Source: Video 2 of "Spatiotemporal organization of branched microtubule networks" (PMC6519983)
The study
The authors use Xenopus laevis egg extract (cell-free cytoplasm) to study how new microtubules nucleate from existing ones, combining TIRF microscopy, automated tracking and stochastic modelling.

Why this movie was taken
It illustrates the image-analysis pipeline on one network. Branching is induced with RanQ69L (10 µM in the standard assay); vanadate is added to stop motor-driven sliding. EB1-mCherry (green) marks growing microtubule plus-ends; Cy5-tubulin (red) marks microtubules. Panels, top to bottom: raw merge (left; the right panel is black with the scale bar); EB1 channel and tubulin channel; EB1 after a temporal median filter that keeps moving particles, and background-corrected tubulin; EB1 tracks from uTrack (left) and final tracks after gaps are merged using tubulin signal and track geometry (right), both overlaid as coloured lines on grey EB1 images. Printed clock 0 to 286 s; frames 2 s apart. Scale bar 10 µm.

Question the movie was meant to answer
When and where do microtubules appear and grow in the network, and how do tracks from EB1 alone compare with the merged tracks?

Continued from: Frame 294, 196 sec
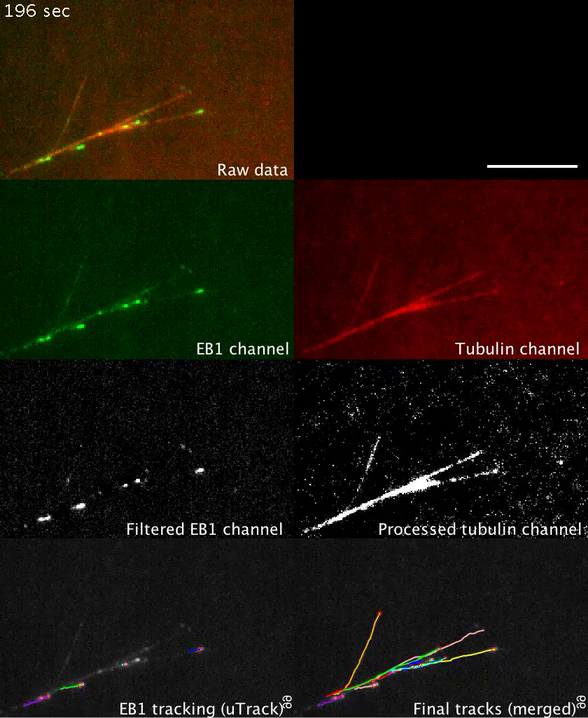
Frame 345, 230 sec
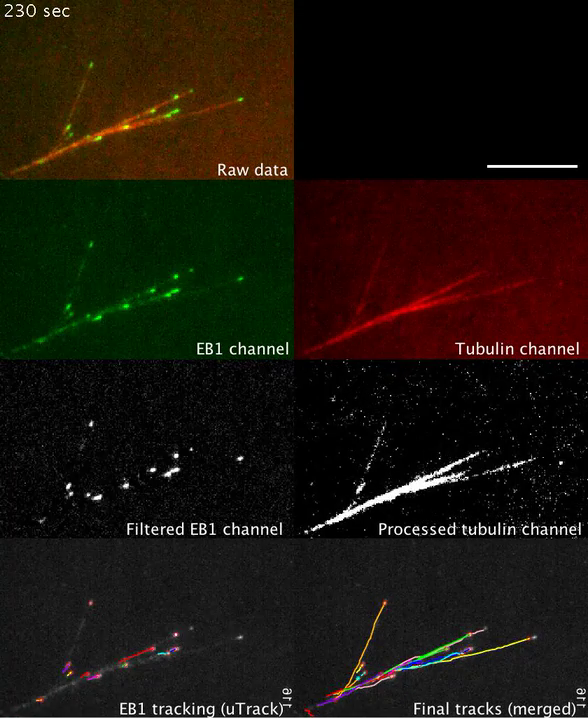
The network is becoming more autocatalytic: EB1-marked ends rise from about eight to thirteen, mostly on lattice already built, though some could be stalled ends regaining caps. At the base of the steep side branch, two plus-ends leave the bundle between 218 and 224 s, then grow roughly 1 µm in 6 s beside the arm. Cy5-tubulin thickens there. They may be second-generation daughters on that arm, or new daughters of the mother following it.

The catastrophe I proposed at 196 s now looks like a shrinkage followed by rescue. EB1 returns to the steep branch at 208-212 s about 1.5 µm short of the point its tip had reached, and the lost stretch carries neither tubulin nor EB1. The end then creeps only about 0.6 µm by 230 s, and tubulin refills behind it, so it has not regained its earlier length. Regrowth of the same microtubule is simplest; a shorter neighbour overtaking an end tilted out of the TIRF field is still possible.

Past the fork, ends advance along both arms at 10-12 µm/min, while the most distal end barely moves. The opposite-side branch gains nearly 5 µm (8 µm/min). The shallow branch proposed at 196 s grows about 1 µm more, then becomes unfollowable after 204 s.

uTrack has lost the opposite-side tip; merging preserves it and extends the side branch.

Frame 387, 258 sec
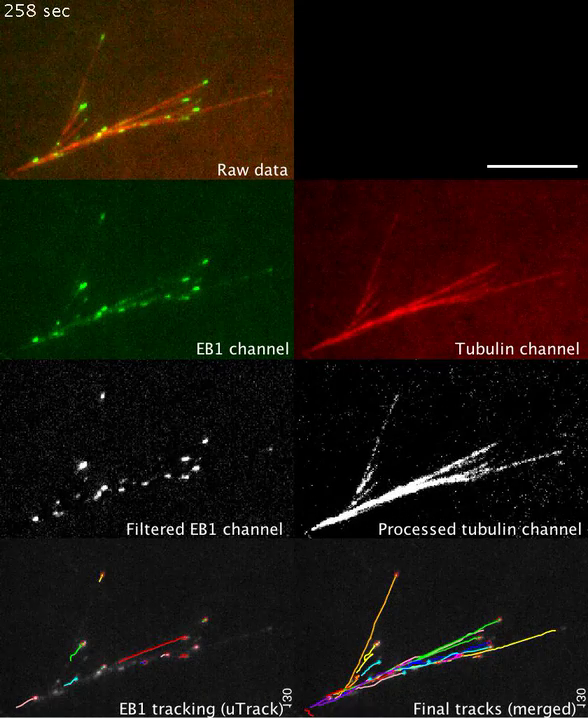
The network is now thickening into a fan, because new plus-ends keep arising on old lattice while earlier daughters extend. From about 238 s, an end near the mother's minus-end advances some 2.5 µm (7-8 µm/min) toward her plus-end. This adds to continued nucleation on her oldest lattice, though a stalled end regaining its cap could look alike. EB1 spots now number about seventeen.

Beside the steep branch, one EB1-marked end moves nearly 3 µm and stands 0.8 µm off that arm, with fainter Cy5-tubulin threads near its base. Its departure from the arm favours a second-generation daughter, but a shared origin on the mother remains possible. The steep branch itself gains about 0.8 µm by 244 s with dim EB1, then 2.5 µm (10-11 µm/min), as expected if its GTP-like cap recovered.

On the upper arm past the fork, a trailing end catches the slow leader around 248 s. The opposite-side tip gains 3.5 µm, then its EB1 fades by 258 s; uTrack has no track there, and the merged one stops about 1 µm short.

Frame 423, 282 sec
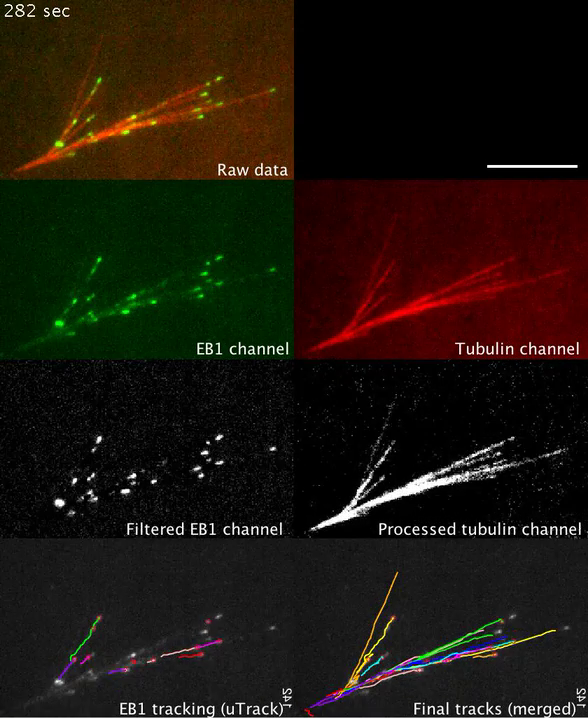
The network is now a multi-armed fan, still nucleating on its oldest lattice. The end near the mother's minus-end advances about 3 µm (8 µm/min) to the steep branch's base. There EB1 forms one large, bright spot by 282 s, probably because a trailing end has caught up, though new nucleation at the fork would look similar.

The end that left the steep arm gains another 3.5 µm (roughly 9 µm/min) and now has a separate Cy5-tubulin arm, confirming a distinct branch. More EB1 ends follow from the base, and a third, shorter tubulin arm is resolving. Whether its template was the mother or the first branch remains unsettled.

The outermost ends have slowed. The steep tip, often dim, gains about 1.6 µm by 276 s (5 µm/min), then its EB1 is undetectable to 282 s; its faint tubulin persists, so a pause or growth out of the TIRF field fits better than a new catastrophe. The opposite-side tip regains EB1 without much advance, suggesting a rebuilt cap. uTrack has no track on either; merging keeps both histories but its steep path stopped around 264 s, and it ends short of both tips.

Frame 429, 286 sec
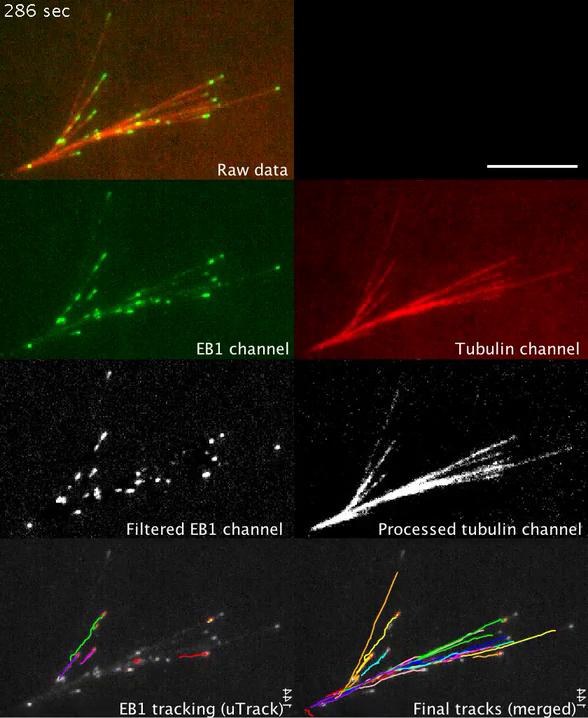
The network ends the recording still nucleating and growing, with roughly two dozen EB1 spots built up from one mother microtubule. Near her minus-end, EB1 appears at 284 s and sharpens into one spot by 286 s, shifting perhaps 0.2 µm toward her plus-end. It is probably another daughter on the oldest lattice, though two seconds cannot prove growth.

The steep daughter probably kept polymerizing while her tip was out of sight. Her EB1 returns at 284-286 s about 1.1 µm beyond where it was last seen at 276 s, roughly 7 µm/min over those 10 s, so she probably grew outside the TIRF field or with too little EB1 to detect, rather than pausing throughout.

The opposite-side tip resumes growth (about 8 µm/min), and the neighbouring second arm advances 0.7 µm. The large EB1 focus at the fork shrinks and elongates, as if overlapping ends are separating.

Merging has preserved branch histories that uTrack fragments, but it stops about 2 µm short of both outermost tips.

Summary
In this extract, existing microtubules act as templates for new ones, so one filament becomes a polar network. RanQ69L, from other work, frees TPX2 from importins, and TPX2 together with augmin and γ-tubulin ring complex nucleates daughters on existing lattice [PMC6959270]. At 0 s a single mother, about 12 µm long, carries EB1 at her plus-end. By 10-20 s two EB1-marked ends grow along her; the first stands about 0.5 µm to her side by 24 s, probably a very shallow branch. More ends appear near the second one's origin by 46 s. A steep side branch, tentative at 62 s, is convincing at 100 s, when Cy5-tubulin links it to the mother, and an opposite-side branch is confirmed by 160 s. From about 144 s more plus-ends arise on old lattice; about eight EB1-marked ends at 196 s become roughly two dozen spots at 286 s. Daughters grow toward the mother's plus-end at about 6-12 µm/min, with stalls and one probable catastrophe and rescue (190-212 s), producing a fan. This increase fits autocatalytic branching, but second-generation origins are unproven.

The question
The movie answers it partly. Plus-ends appear from the first seconds, almost entirely on existing polymer, and the later ones mostly on older lattice (46, 144-160, 196, 286 s). Off-axis growth is first resolved at 22-24 s and tied to a tubulin arm by 90-100 s. Exact origins remain uncertain because microtubules overlap and two-second steps approach localization error. uTrack fragments paths, loses stalled ends and accepts a fixed distant spot that merging excludes (46 s). Merging keeps branch histories (100, 196 s), but it probably joins the first daughter to the mother's own reviving tip (64-80 s) and stops about 2 µm short of both outermost tips at 286 s. The uTrack panel may draw only currently active tracks, which would exaggerate the contrast. Without independent ground truth, accuracy cannot be scored.

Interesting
1. Nucleation recurs near the mother's minus-end and the steep branch's base (46, 144-160, 218-224, 258-286 s). Older lattice may have loaded more TPX2 or augmin, or a local cluster may persist. The study's TPX2 movie supports the first: GFP-TPX2 coats old lattice and ends about 5 µm behind a growing tip. Confidence is moderate, because returning caps can mimic new ends and TPX2 is not labelled here. Relate each nucleation site to TPX2 and γ-tubulin ring complex on the same lattice.

2. The first tubulin-linked branch leaves at about 40°, the opposite-side branch at about 15°, and other daughters nearly follow the bundle. The nucleating complex may be flexibly attached, or daughters may bend or be bundled after nucleation. Confidence is low to moderate with so few branches in projection. Measure many angles in 3D, with and without bundling proteins.

3. Plus-ends mostly stall and lose EB1, then resume while tubulin persists (the steep branch at 136-154 s), but the same branch loses about 2 µm of tubulin after 190 s and resumes from the shortened end by 208-212 s. Pauses and rescue could both keep branches available as templates. Confidence is low to moderate, since its tip also seems to grow unseen at 276-286 s. Simultaneous TIRF and volumetric imaging would separate pauses and shrinkage from tilting.

